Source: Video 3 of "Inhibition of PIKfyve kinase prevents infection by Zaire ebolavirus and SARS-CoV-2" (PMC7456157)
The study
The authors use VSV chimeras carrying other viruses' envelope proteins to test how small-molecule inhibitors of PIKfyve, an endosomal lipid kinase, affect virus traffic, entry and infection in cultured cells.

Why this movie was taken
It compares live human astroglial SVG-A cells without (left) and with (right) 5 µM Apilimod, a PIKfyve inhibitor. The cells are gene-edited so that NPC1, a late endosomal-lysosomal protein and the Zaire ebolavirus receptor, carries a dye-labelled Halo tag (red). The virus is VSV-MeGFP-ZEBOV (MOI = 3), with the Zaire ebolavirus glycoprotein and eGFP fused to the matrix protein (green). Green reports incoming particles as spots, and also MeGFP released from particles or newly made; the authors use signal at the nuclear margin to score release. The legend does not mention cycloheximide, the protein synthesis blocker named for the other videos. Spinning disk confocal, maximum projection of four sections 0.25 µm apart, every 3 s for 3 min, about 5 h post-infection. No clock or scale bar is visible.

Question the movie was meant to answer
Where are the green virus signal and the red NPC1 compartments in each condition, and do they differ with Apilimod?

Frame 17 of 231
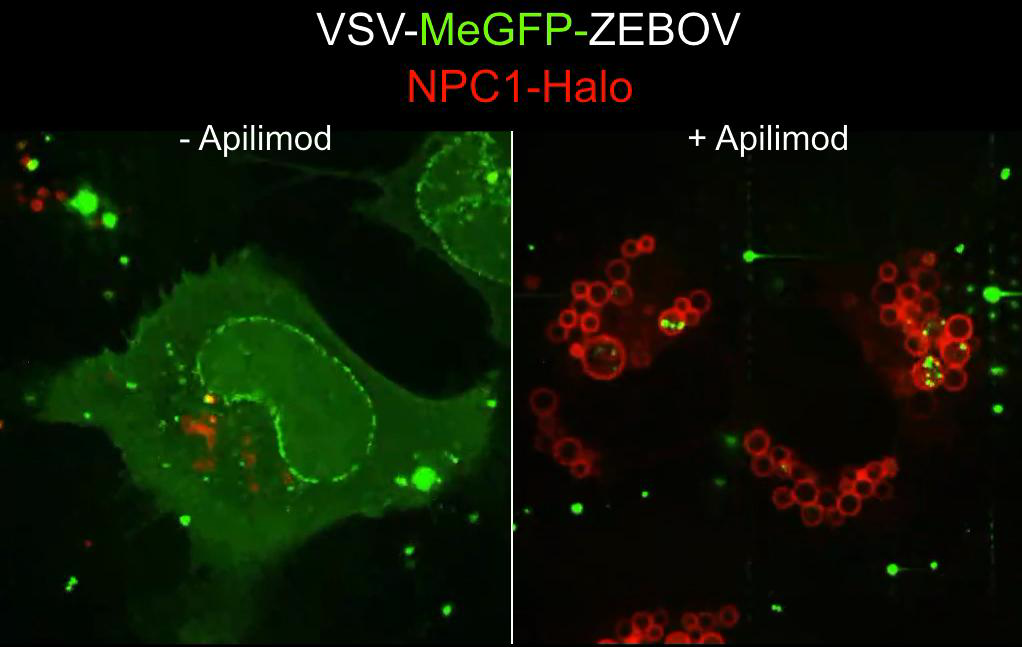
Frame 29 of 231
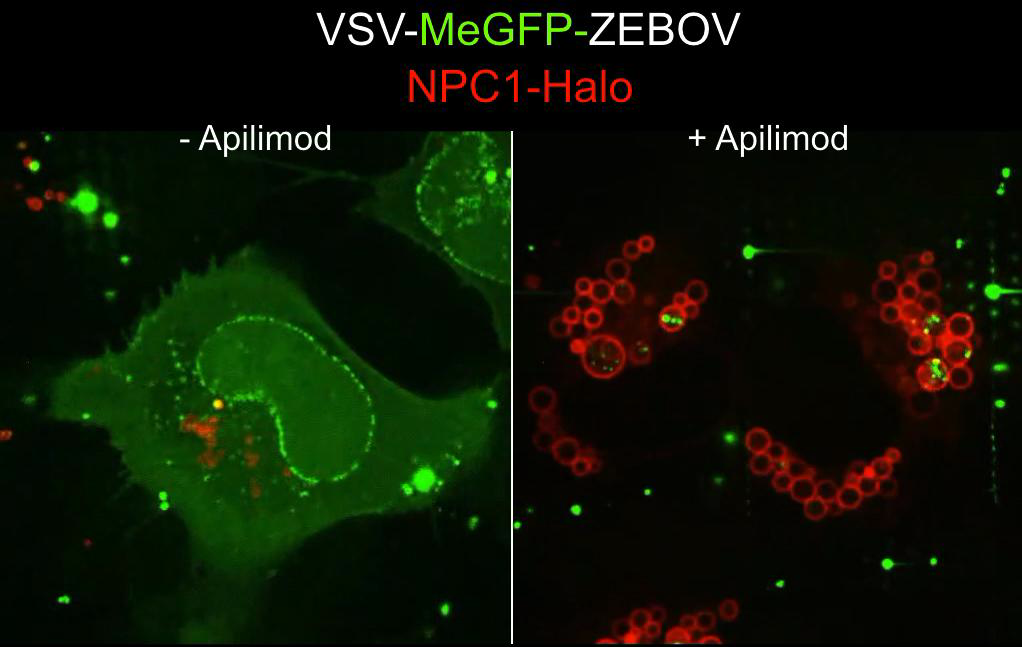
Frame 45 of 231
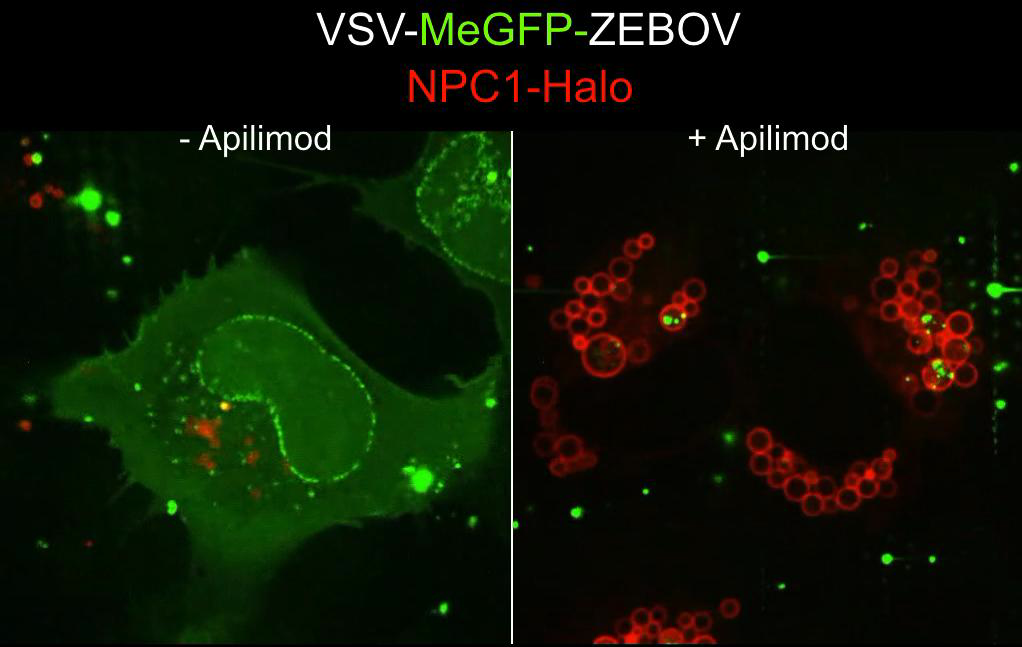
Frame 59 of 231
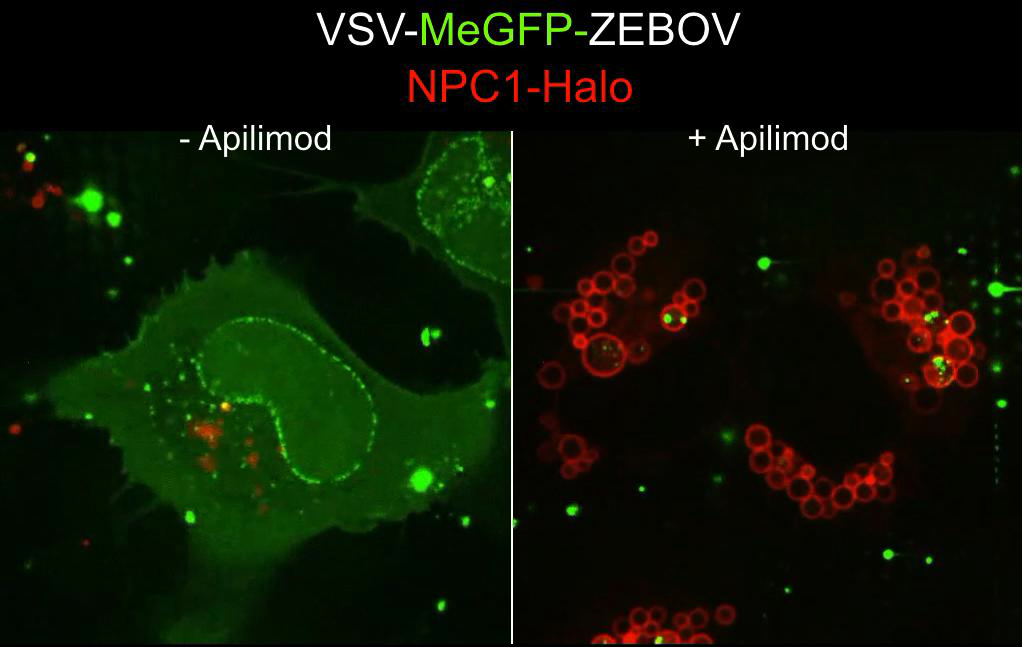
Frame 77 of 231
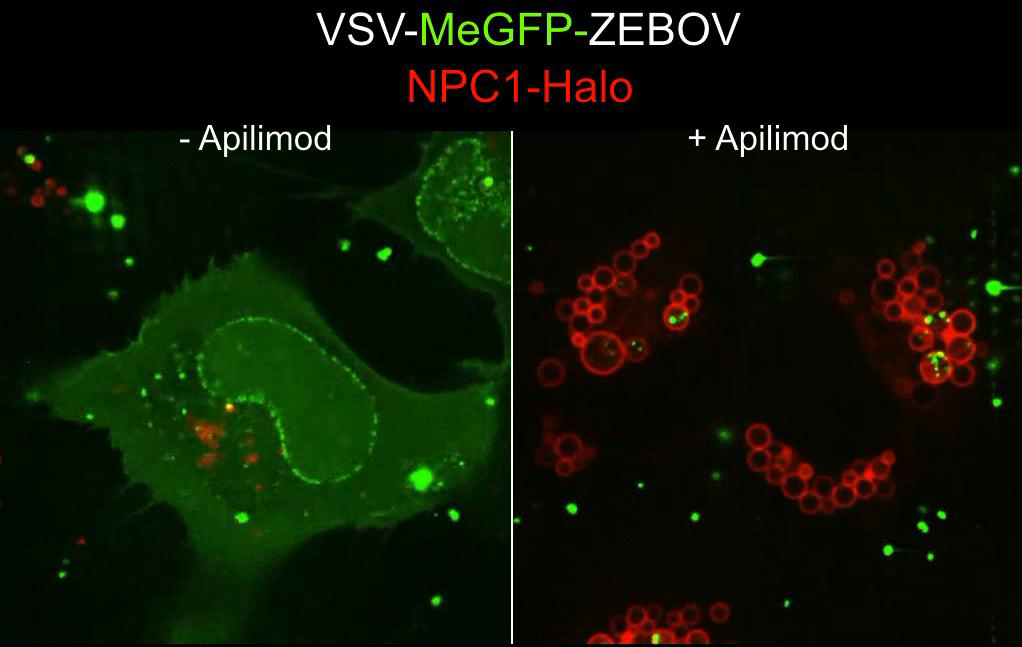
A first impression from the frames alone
Trapped virus shows two mobility classes: slow, ordered clumps in one vacuole, fast scrambling in another. Seen: in the bright vacuole, MeGFP clumps form an evenly spaced row across the lumen (about frames 17-40), then become two clumps near opposite sides (about 53-73), changing only gradually over tens of seconds. In the largest vacuole the fainter spots take a new arrangement in most sampled images, and free clumps outside cells jump within one 3 s step. Established: virus-sized particles in a watery lumen of micrometre scale should randomise within seconds. Inference: the clumps in the bright vacuole may be large aggregates, held by the limiting membrane or internal membranes, or sitting in a dense lumen. This qualifies the notes' picture of free drift in fluid. If virus is tethered at an NPC1 membrane without releasing matrix protein, the block would lie after attachment in that vacuole. The two vacuoles may therefore represent different arrested states.

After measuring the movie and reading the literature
Trapped virus: some vacuoles still, some churning
In drug-swollen compartments, virus clumps in some vacuoles hold their places for a minute or more while spots in others rearrange within 3 seconds, and one vacuole of each kind was also seen with a related virus that the drug does not block, so the stillness does not by itself show how the drug stops Ebola-type entry.

When PIKfyve is blocked, endosomes swell into round vacuoles and Ebola-type virus collects inside without releasing its contents. The first reader saw virus stay put in one bright vacuole and rearrange in the largest one, and suggested two arrested states, one perhaps tethered to NPC1. The decisive tests for a tether (a glycoprotein that cannot bind NPC1, inert beads, fast raw imaging) cannot be run here.

The contrast is real for the named pair, one vacuole each. The movie has only 40 distinct time points; the rest is a loop. With the membrane excluded, the bright vacuole keeps its pattern (0.89 at 3 s, 0.58 at 60 s) and the largest does not (0.40, 0.18). Empty vacuoles also score 0.48-0.57 at 3 s, so the stronger evidence is linking against shuffled time: 0.83 of detections in longer tracks against 0.29 expected in the bright vacuole, and 0.09 against 0.01 in the largest. The largest is fast, yet keeps slight memory. Dimming the bright vacuole does not remove its persistence.

Two corrections matter. The row is not fixed: the right clump sits on the NPC1 ring but jumps and briefly vanishes, the middle one leaves, and the left one, which moves least with it, is inside the ring. And the classes grade into each other: of nine ringed vacuoles in three movies, four are slow, one intermediate and four fast.

Something probably holds the slow clumps. A simulated particle confined in water would step about 0.9-1.2 um in 3 s; the left and middle clumps step 0.16 um, needing about 100-fold or greater slowing. Wall drag, not simulated, explains part. Wall contact, internal membranes and local crowding remain unseparated.

The Ebola-specific reading is weakened, not excluded. With plain VSV, which enters despite Apilimod, one of two ringed vacuoles is slow and one fast; with VSV-ZEBOV in Movie 2 the split is the same. The slow plain-VSV vacuole is less persistent than the bright one (0.24 against 0.58 at 60 s), so NPC1 might still add to retention. Those movies label Rab5c, not NPC1.

The source paper already says virus in these vacuoles is often relatively immobile beside the limiting membrane, and proposes binding without fusion or fusion with internal vesicles. Its Figs 3-5 and supplement show or count virus but not motion. What is left is the fast population, the range, and a single slow plain-VSV vacuole: a modest qualification of the Discussion.

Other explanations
Not mutually exclusive.
(a) Ebola glycoprotein tethered to NPC1 as the main cause in A: about 25%. For: the right clump lies on the NPC1 ring; the plain-VSV slow vacuole is less persistent than A. Against: the stillest clump (left) is green-only and inside the ring; 1 of 2 plain-VSV ringed vacuoles is also slow. NPC1 was not imaged in Movie 1. No binding mutant, so not excluded.
(b) Uniformly dense lumen in A: about 10%. Against: the right clump in the same lumen streaks and jumps.
(c) Aggregate size alone in watery lumen: about 10%. For: large clumps (vertical FWHM left 7-10 px, middle 4.5-5.5 px). Against: about 100-fold or more extra slowing needed; the smaller middle clump moves no more than the left one.
(d) Brightness or compression artefact: below 5%. A dimmed still persists; a bright fast vacuole exists in Movie 1.
(e) Projection artefact: contributes. Four sections taken at different times may show one fast particle several times (inference), exaggerating B's rearrangement; it cannot make A look still.

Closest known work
Nearest: PMC7456157 (source, opened): same slow wall-adjacent virus and same tether idea. Left as new: the fast population, the range between vacuoles, and one slow vacuole with plain VSV. 
PMC5402990 (passages opened): apilimod makes Ebola VLPs accumulate in EEA1 endosomes and lowers arrival at NPC1 endolysosomes; fixed cells, no mobility in the passages read. 
PMC4807365 (commentary, passages opened): live tracking of VSV-EBOV GP fusion in NPC1 compartments, lipid mixing separable from release; no mobility inside swollen vacuoles. 
PMC4973667 (passages opened): vaccinia entry needs PIKfyve; no lumenal mobility in the passages read. 
PMC3609765 (abstract only): PIKfyve-inhibitor vacuoles often contain internal membranes and inclusions, a possible reason for retention.

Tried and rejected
Chained phase-correlation registration drifted for A; ring fitting replaced it and a check's A positions are not used. Dim vacuole C was dropped because its ring fit failed. F gave 0.84 at 3 s by phase correlation but 0.64-0.73 by ring fit, so its value is uncertain. Full-disc correlation was replaced by a membrane-excluded mask plus shuffle tests because empty vacuoles also scored. Comparison with unconfined diffusion (2-4 um per 3 s) was replaced by a confined simulation (0.9-1.2 um). A rigid chain of clumps was not supported. Frames after 80 are loop repeats. Eight searches found no report of virus mobility classes in PIKfyve-inhibited vacuoles; open-access papers only.

